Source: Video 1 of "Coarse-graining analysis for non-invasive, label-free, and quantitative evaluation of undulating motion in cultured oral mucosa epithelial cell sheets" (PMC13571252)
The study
The authors grow confluent sheets of human oral mucosa keratinocytes (COMECS, cultured oral mucosa epithelial cell sheets, meant for grafting), film them without labels, and test whether video analysis of cell motion could help judge sheet quality.

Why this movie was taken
It is the representative raw comparison of two ways of making the sheets. Left: standard COMECS, switched at full confluence to EpiLife medium with 10% fetal bovine serum. Right: sub-standard COMECS, switched to serum-free EpiLife with 1.2 mM calcium. Both are probably passage 2 cells, filmed between 48 and 96 h after the switch; the caption does not say. Label-free greyscale images, 4x objective, no fluorescent marker. The methods give one image every 8 min for 4 h (31 images); the file has more frames than that, so frames may be repeated or blended, and no clock is printed. The microscope had small vibrations that can shift the whole field in some frames. Each panel has a scale bar at lower right (it appears to read 400 µm on the left; the right is hard to read).

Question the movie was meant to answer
How do cells move within a confluent sheet, and does the motion differ between the two culture conditions?

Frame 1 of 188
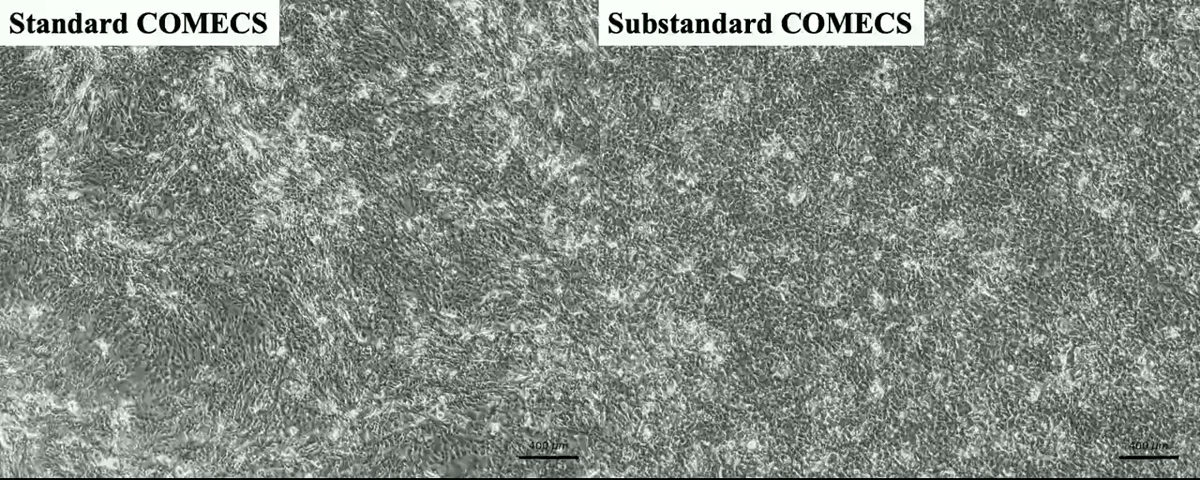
Both panels show oral mucosa keratinocytes packed into a confluent sheet with no open gaps, so any cell that moves must slide past its neighbours or carry them along. In keratinocytes generally, raised calcium strengthens cadherin junctions and desmosomes and starts differentiation and stratification. Cells still crawl on their substrate using actomyosin and integrins, and whether a sheet flows or jams depends on how that traction balances against crowding and adhesion. Serum adds growth factors and lipids as well as some calcium, so the two media differ in more than calcium. The movie tests whether that difference changes collective motion.

The two sheets already differ in organisation. Standard cells are often elongated and lie parallel to their neighbours in bands and curved swirls, as the close-up shows, with local orientation changing from one domain to the next. Such order suggests coordinated flow, past or ongoing, though crowding alone can also align cells. Sub-standard cells form a more uniform, cobblestone-like mosaic with little shared direction. The bright patches, streaky in the standard sheet and scattered in the other, are probably thicker, piled-up or rounded cells; without labels, stratifying cells cannot be told from dying ones. A single frame cannot show which sheet moves more.

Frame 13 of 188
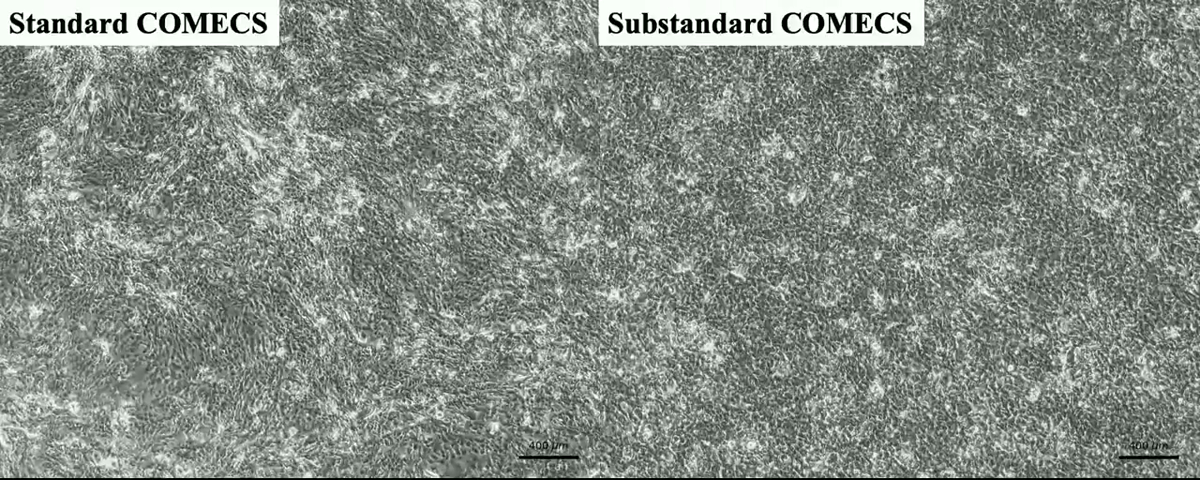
Over what is probably one real image, about 8 min, the standard keratinocytes begin to slide together within the sheet. Most cells shift about 2 to 7 µm, less than a cell length, and neighbouring regions head different ways: cells around the diagonal streak of elongated cells move about 9 µm toward the sheet's left edge, while cells close to that edge move back toward them. The streak and the larger bright patches look stable because they travel with the cells around them. This fits actomyosin-driven crawling coordinated through contacts between neighbours. A stage shift would carry all cells the same way, and a focus change would not carry them sideways.

The sub-standard sheet keeps its mosaic and bright spots. Apart from a shift of the whole field by about 1 µm, its cells move less than about 0.5 µm relative to one another, which is near the limit of detection. Its cells seem more tightly held, perhaps by stronger junctions, weaker traction or tighter packing, and the movie does not say which.

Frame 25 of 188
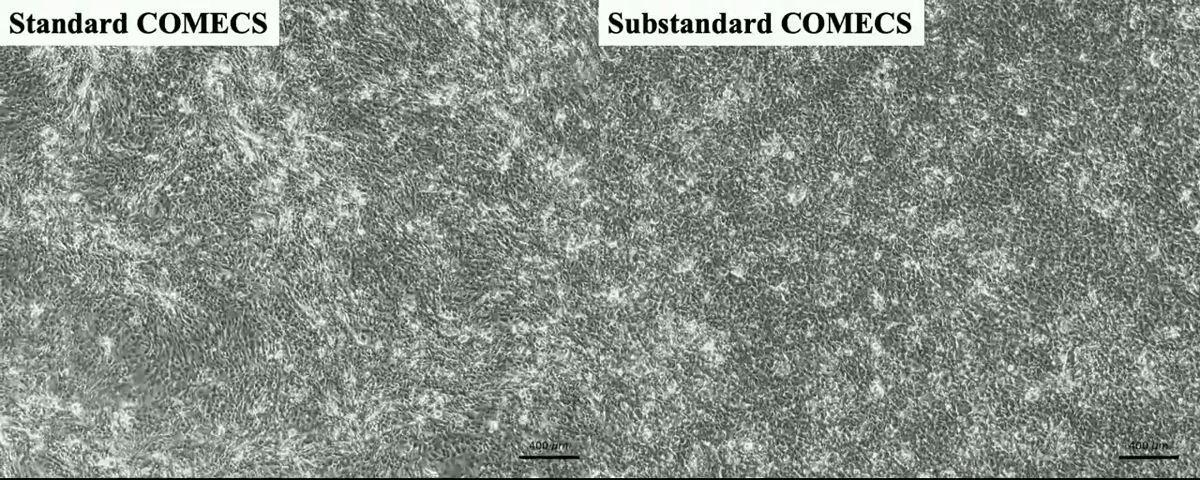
The standard keratinocytes are streaming as a connected sheet. Over about another 16 minutes most cells travel 7 to 19 µm, about 14 µm at the median (roughly 50 µm/h). Cells around the diagonal streak keep moving toward the left edge, about 18 µm, while cells in the lower middle of the sheet move about 24 µm toward the lower edge and leftward. The streak, the neighbouring band of parallel cells and the larger patches persist because their cells move together and keep their neighbours, so the order is carried along rather than held still. Each region keeps the direction it had in the previous step, as expected if polarised cells crawl persistently and align their motion through contacts. The changes arrive in small steps, which reflects the sparse imaging rather than pulsed movement.

The sub-standard mosaic holds its arrangement, with cells moving only about 0.5 µm relative to one another. The contrast is therefore one of sustained flow against near stillness, but it does not show whether adhesion, traction or packing is responsible.

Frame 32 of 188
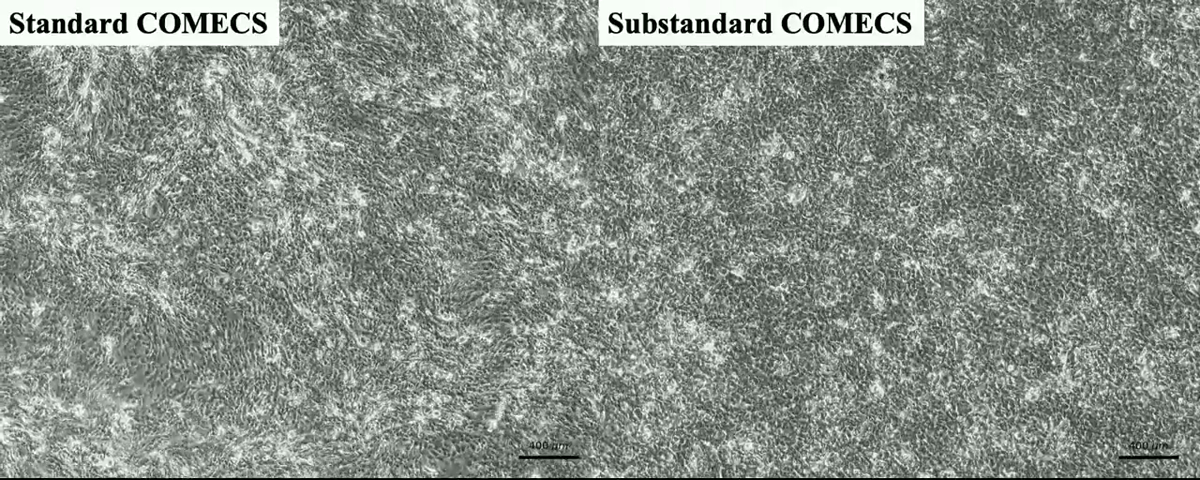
The standard keratinocytes keep streaming in the same directions through two more imaging steps, one at the start and one at the end of this interval. The stillness between them is probably repeated images, not resting cells. Cells travel about 14 µm in these 16 minutes, and the sheet as a whole has a net drift toward its lower edge, strongest in the middle and on the right, while cells near the left edge move inward instead. The bright patches and aligned bands ride along with their cells, so this is flow that preserves neighbours rather than jostling on the spot.

The bright cluster toward the right of this sheet looks broader at the last step for a different reason. A hazy body comes in from the sheet's upper right corner, brightens a nearby patch at the first step and lies over the cluster at the second, covering 300 to 450 µm each time. That is some fifty times farther than the cells move, so it is probably loose material above the sheet, not cells rounding, dividing or leaving.

The sub-standard mosaic shows no clear rearrangement.

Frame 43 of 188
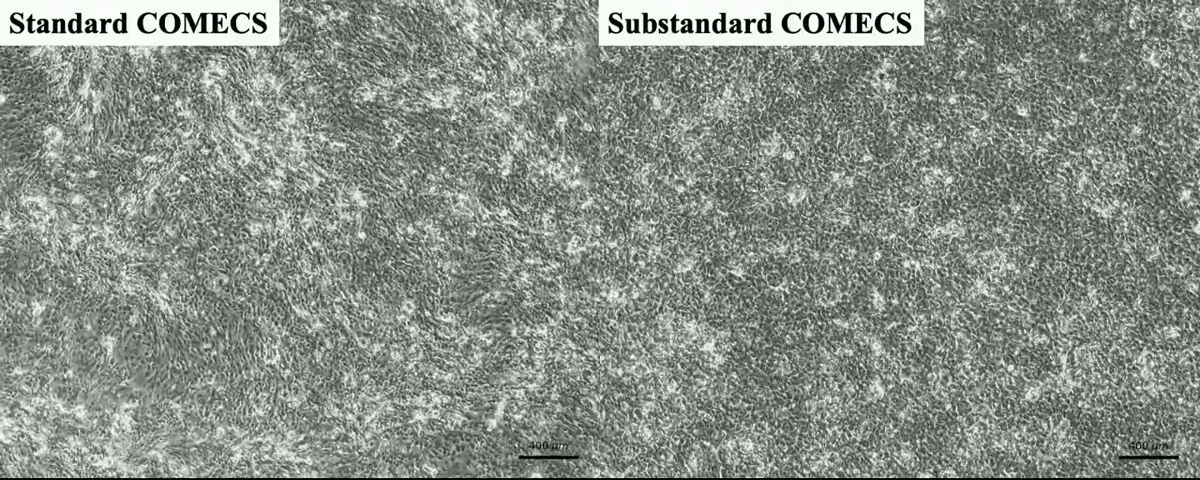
The standard keratinocytes keep flowing through the single imaging step in this interval, moving about 8 µm in about 8 min (close to 60 µm/h), again mainly toward the sheet's lower edge with side streams in other directions. The fan of parallel cells travels more slowly, about 5 µm, and keeps its orientation while its cell outlines become more distinct. Faster streams beside slower groups mean that the sheet shears gently as it moves, while close neighbours stay together.

The most conspicuous change lies above the cells. The hazy body that covered the bright cluster toward the right of this sheet moves on by about 430 µm, so the cluster looks narrower and a small bright group seems to appear beside the fan. The cluster was uncovered, with no sign that its cells contracted. A smooth patch lacking cell texture near the sheet's upper right is probably a second such body, not a gap.

The sub-standard mosaic and its bright cells stay in place, so the contrast continues.

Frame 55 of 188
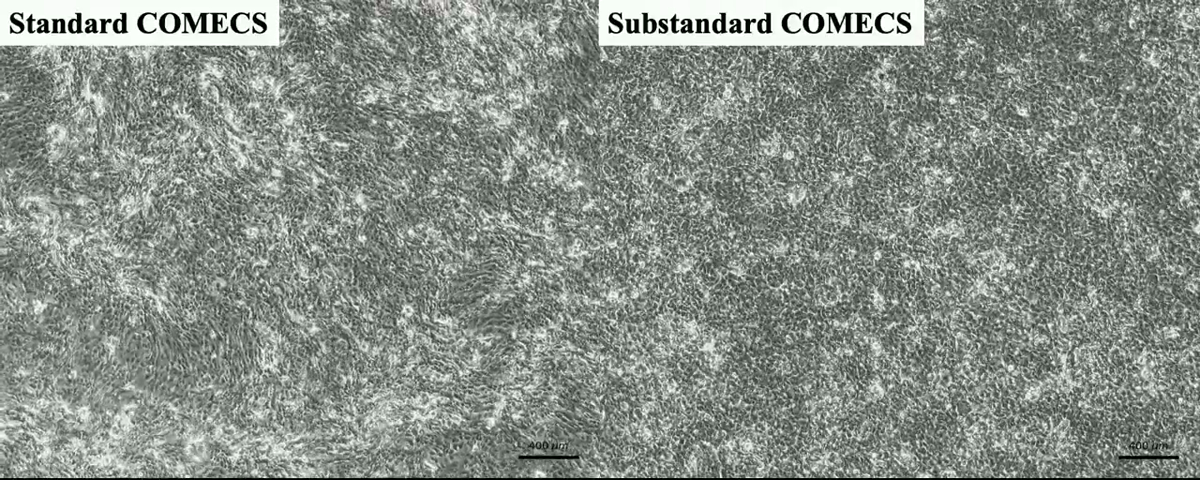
The standard keratinocytes travel about 24 µm over three imaging steps, roughly a cell length in 24 minutes, while keeping their larger order. The fan of parallel cells keeps its curvature and moves about 18 µm, and the small ring-shaped bright cell beside it moves about 27 µm with roughly the same surroundings. They seem to hold their places only because the neighbouring cells go with them. Collective crawling explains this better than jostling, since jostling would not carry whole groups the same way for three steps.

The most conspicuous changes are probably not sheet movement. Hazy bright patches appear beside the fan, then at other sites, and each is gone within one or two real images, with the cell texture beneath returning largely unchanged. They shift by several hundred micrometres per image, mostly toward the lower edge, far faster than the cells, so loose cells or debris drifting above the sheet are likely.

The sub-standard mosaic again keeps its arrangement. The motility contrast should be judged from persistent cell outlines, because passing material would exaggerate motion in the standard sheet.

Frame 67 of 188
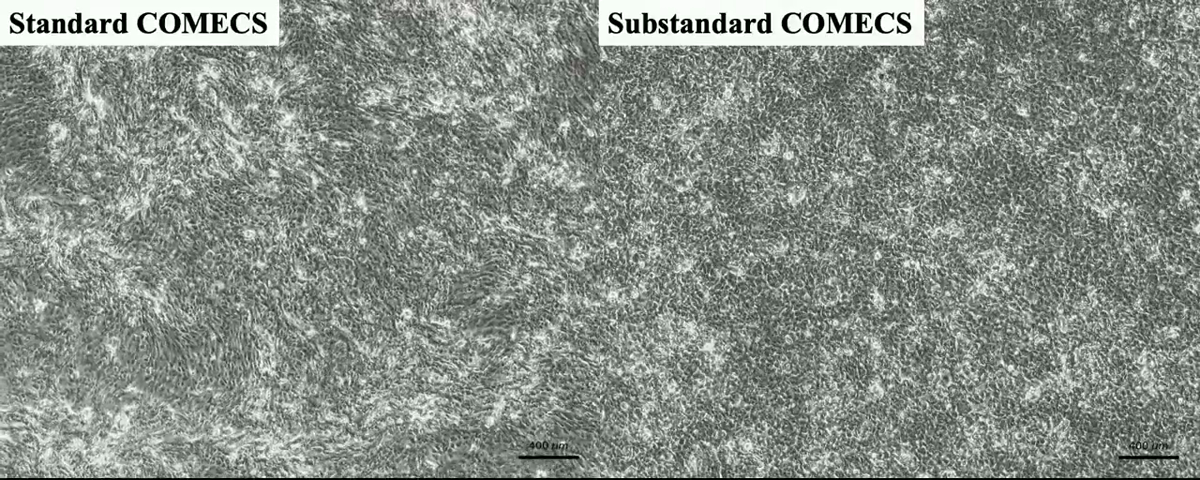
The standard keratinocytes stream on, about 16 µm in two imaging steps, and the streams now visibly meet. In the upper left of this sheet the looped bright cluster and the diagonal streak both move about 16 to 21 µm toward the left edge and downward, carrying their bands with them, while cells near the left edge move about 13 µm inward. Cells between them are being brought together, and a grainy bright area there is becoming brighter. Crowding, thickening or piling up where flows converge would produce this, although no height is measured here. The streak looks straighter and more sharply outlined for part of the interval; cells lengthening along a shared axis could do that, as could a height change.

A smooth haze covers the cell texture at this sheet's left edge for about one real image and then clears, and a ring-like brightening near its lower edge also goes; both are probably loose material above the cells.

The sub-standard mosaic keeps its bright cells and neighbours, moving less than about 0.5 µm.

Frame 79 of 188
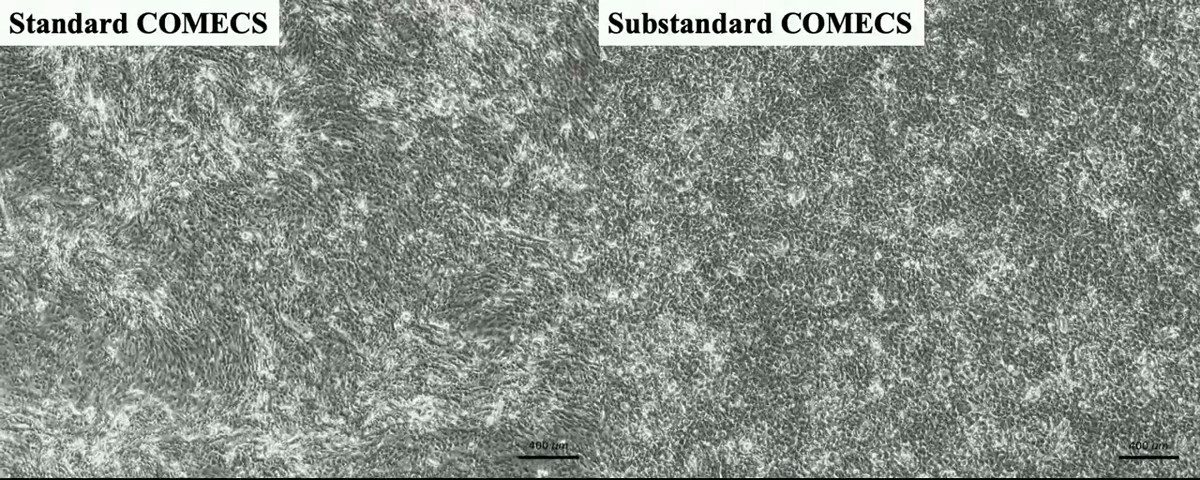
The standard keratinocytes flow about 17 µm in two imaging steps while close neighbours stay together. In the lower left of this sheet, the trough of parallel cells between two bright streaks keeps its curvature and both borders, yet the whole domain drifts about 13 µm, toward the lower edge and leftward. Its order is kept while it moves, as expected if the cells crawl together and are coupled by contacts and crowding. A bright patch to its right swells for one real image and is gone by the end, so it is probably passing material rather than stratification.

The straight streak in the upper left has lost much of its sharp outline within a broader, grainier bright area. Cells still stream into that area from both sides, so crowding or thickening there is a likely cause, although overlying material or a height change without crowding cannot be excluded.

The sub-standard mosaic shows no clear rearrangement, so the contrast is one of sustained streaming versus little detectable motion.

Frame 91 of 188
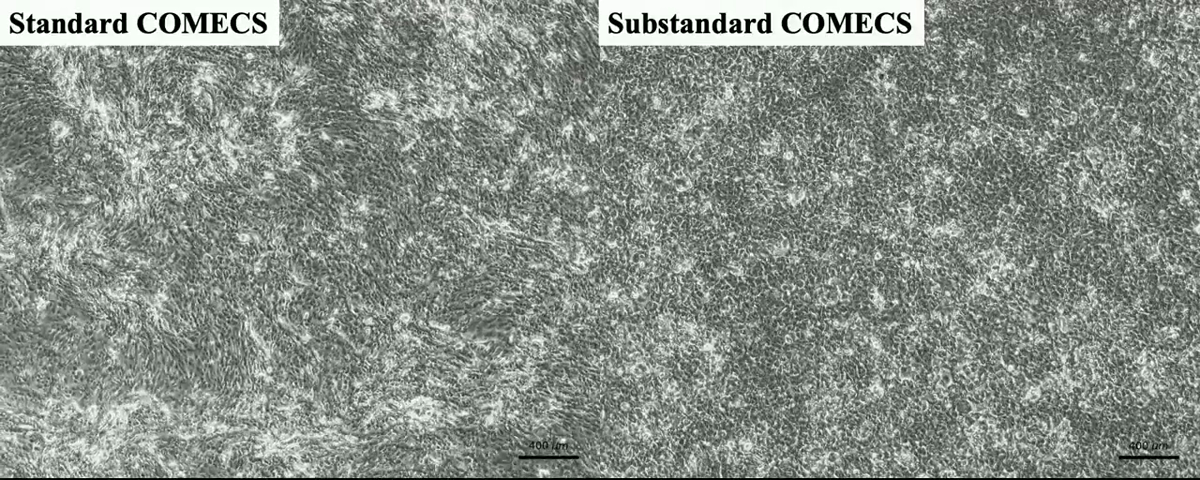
The standard keratinocytes keep streaming, about 16 µm over two imaging steps, but not at one speed. The fan of parallel cells is a slow island that moves only about 7 µm and holds its curve, the ring-shaped bright cell at its tip moves about 12 µm, and cells elsewhere go up to 21 µm. Differences of this kind strain the sheet gently, and cells with stronger adhesion to the substrate, or groups caught between opposing streams, could lag in this way. The ring-shaped cell's rim becomes a more complete, brighter circle from mid-interval to the end. That suggests a cell rounding up or sitting higher, perhaps before division or while detaching or dying, but no daughter cells or exit from the sheet appear, and focus could contribute.

A large, smooth bright body near this sheet's lower right edge is present in one real image and then gone, leaving textured cells and no gap. It fits loose cells or debris passing above the sheet rather than extrusion there.

The sub-standard mosaic shows no clear rearrangement.

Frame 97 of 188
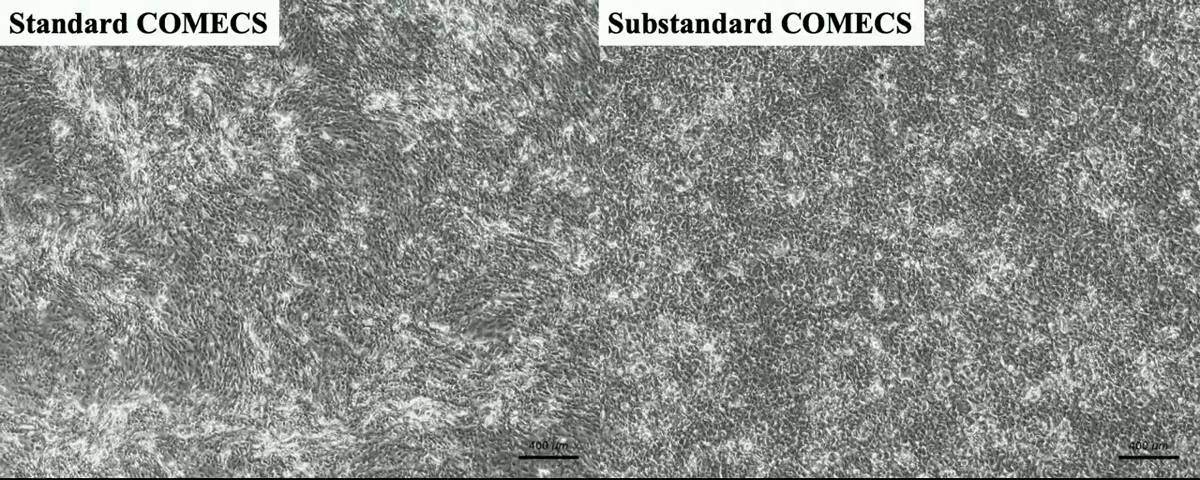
The standard keratinocytes make one visible move, at the very end of this interval, and it is the same streaming as before. The earlier stillness again fits repeated images, so the whole change belongs to roughly one 8 min imaging step, in which cells travel about 9 µm (near 65 µm/h). In the upper left of this sheet, where a grainy, disordered area meets a sweep of parallel cells, a row of small rounded outlines becomes harder to follow, while a crescent-edged bright structure, several bright cells and the parallel cells shift by less than a cell length with their neighbours. The parallel cells keep their direction.

One step alone would be weak evidence for directed crawling, but each region moves the way it has been moving, and different regions move in different directions at once. A stage shift cannot do that, and a focus change would not persist in direction.

The sub-standard mosaic shows no clear rearrangement, with relative movement of about 0.3 µm.

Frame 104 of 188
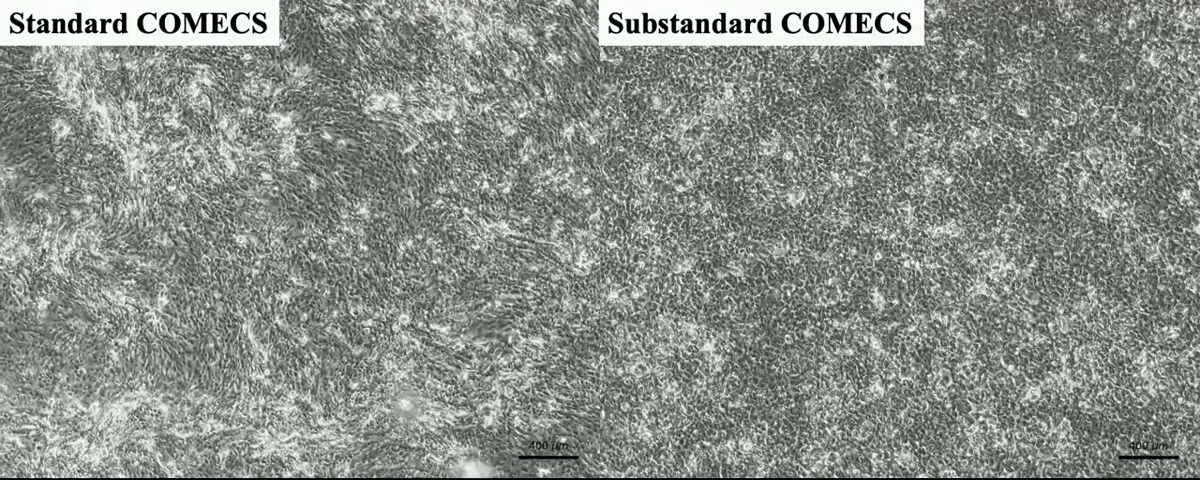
The standard keratinocytes move about 8 µm in a single step at the end of the interval, again mainly toward the sheet's lower edge. The fan of parallel cells stays a slow region, moving about 3 µm, and the ring-shaped bright cell at its tip moves about 5 µm beside the same neighbours. That cell's rim looks fainter and less complete again, with no daughter cells visible, so a reversible height or focus change now seems likelier than the rounding before division I suggested earlier.

The largest change is probably not sheet movement. A smooth body with a dark halo appears over the arched bright patch below the fan and hides much of it, and another appears at the sheet's lower edge. Part of the arch can still be made out beside the halo, so the attached cells have not flattened or left. Loose cells or debris above the sheet account for both bodies.

The sub-standard mosaic shows no clear rearrangement.

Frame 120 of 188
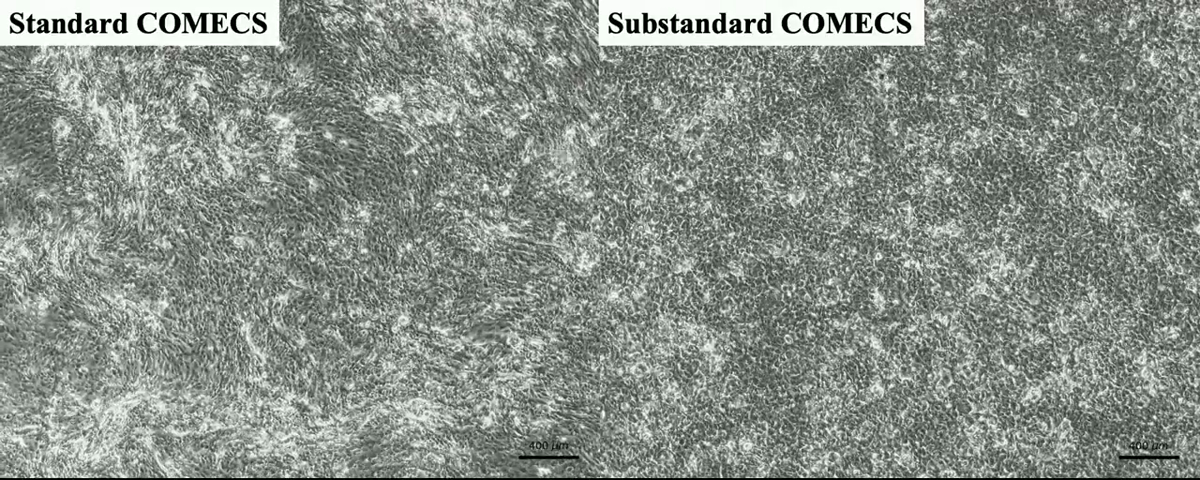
The standard keratinocytes stream about 17 µm over two imaging steps. The slender streak of elongated cells near the sheet's right side keeps its direction while moving about 13 µm toward the lower edge, and the ring-shaped bright cell moves about 10 µm beside the slow fan, with no daughter cells. Close neighbours travel together, so order is preserved within the flow.

The two smooth bodies near the lower edge appear in new places after the first step and are gone after the second, and the arched patch of cells that one of them had hidden is visible again. If they are the same objects, they moved roughly 150 to 450 µm in about 8 min, going by the scale bar. The keratinocytes here crawl only about 8 µm in that time, so these are almost certainly loose cells or debris carried by medium. A hazy patch at the right makes a similar jump, about 340 µm, over cell texture that remains afterward.

The sub-standard mosaic shows no clear rearrangement.

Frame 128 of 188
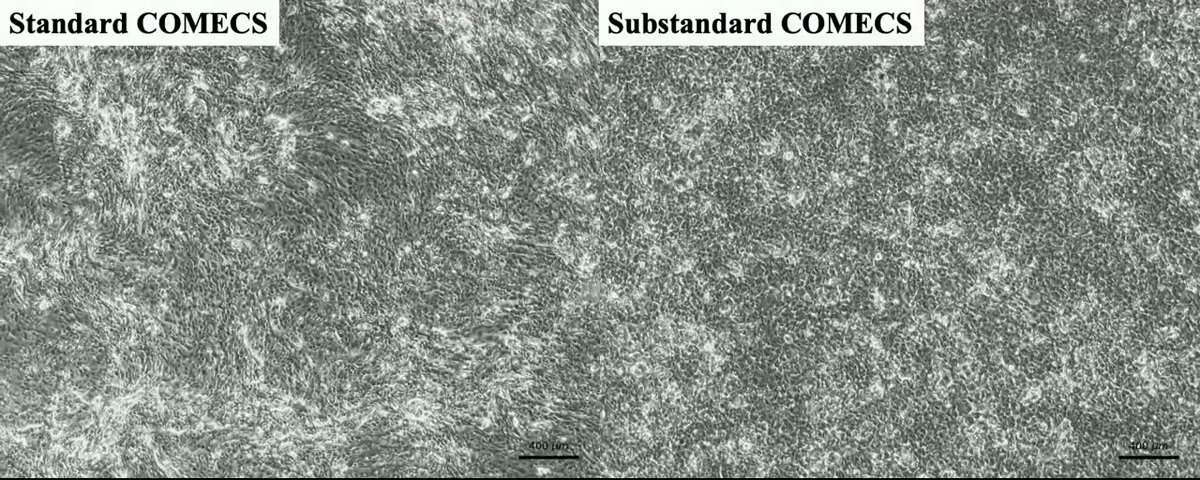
The standard keratinocytes stream about 17 µm in two imaging steps, early and at the very end. The slender streak of elongated cells and the parallel cells beneath it keep their direction while moving about 17 µm toward the lower edge, and the short bright rod and small bright cells around it keep their spacing because they belong to the same moving patch. Contacts and crowding hold such a patch together; they do not stop it from travelling.

The one much larger displacement probably lies above the sheet. The hazy patch near this sheet's right edge travels down that edge, roughly 400 to 500 µm in each step by the scale bar, and textured cells with no gap show where it has been. Repeated travel in one direction, about fifty times faster than these cells, fits loose cells or debris carried by slow flow in the medium.

The sub-standard mosaic shows no clear rearrangement, so the difference in actual cell motion is large even after the drifting material is set aside.

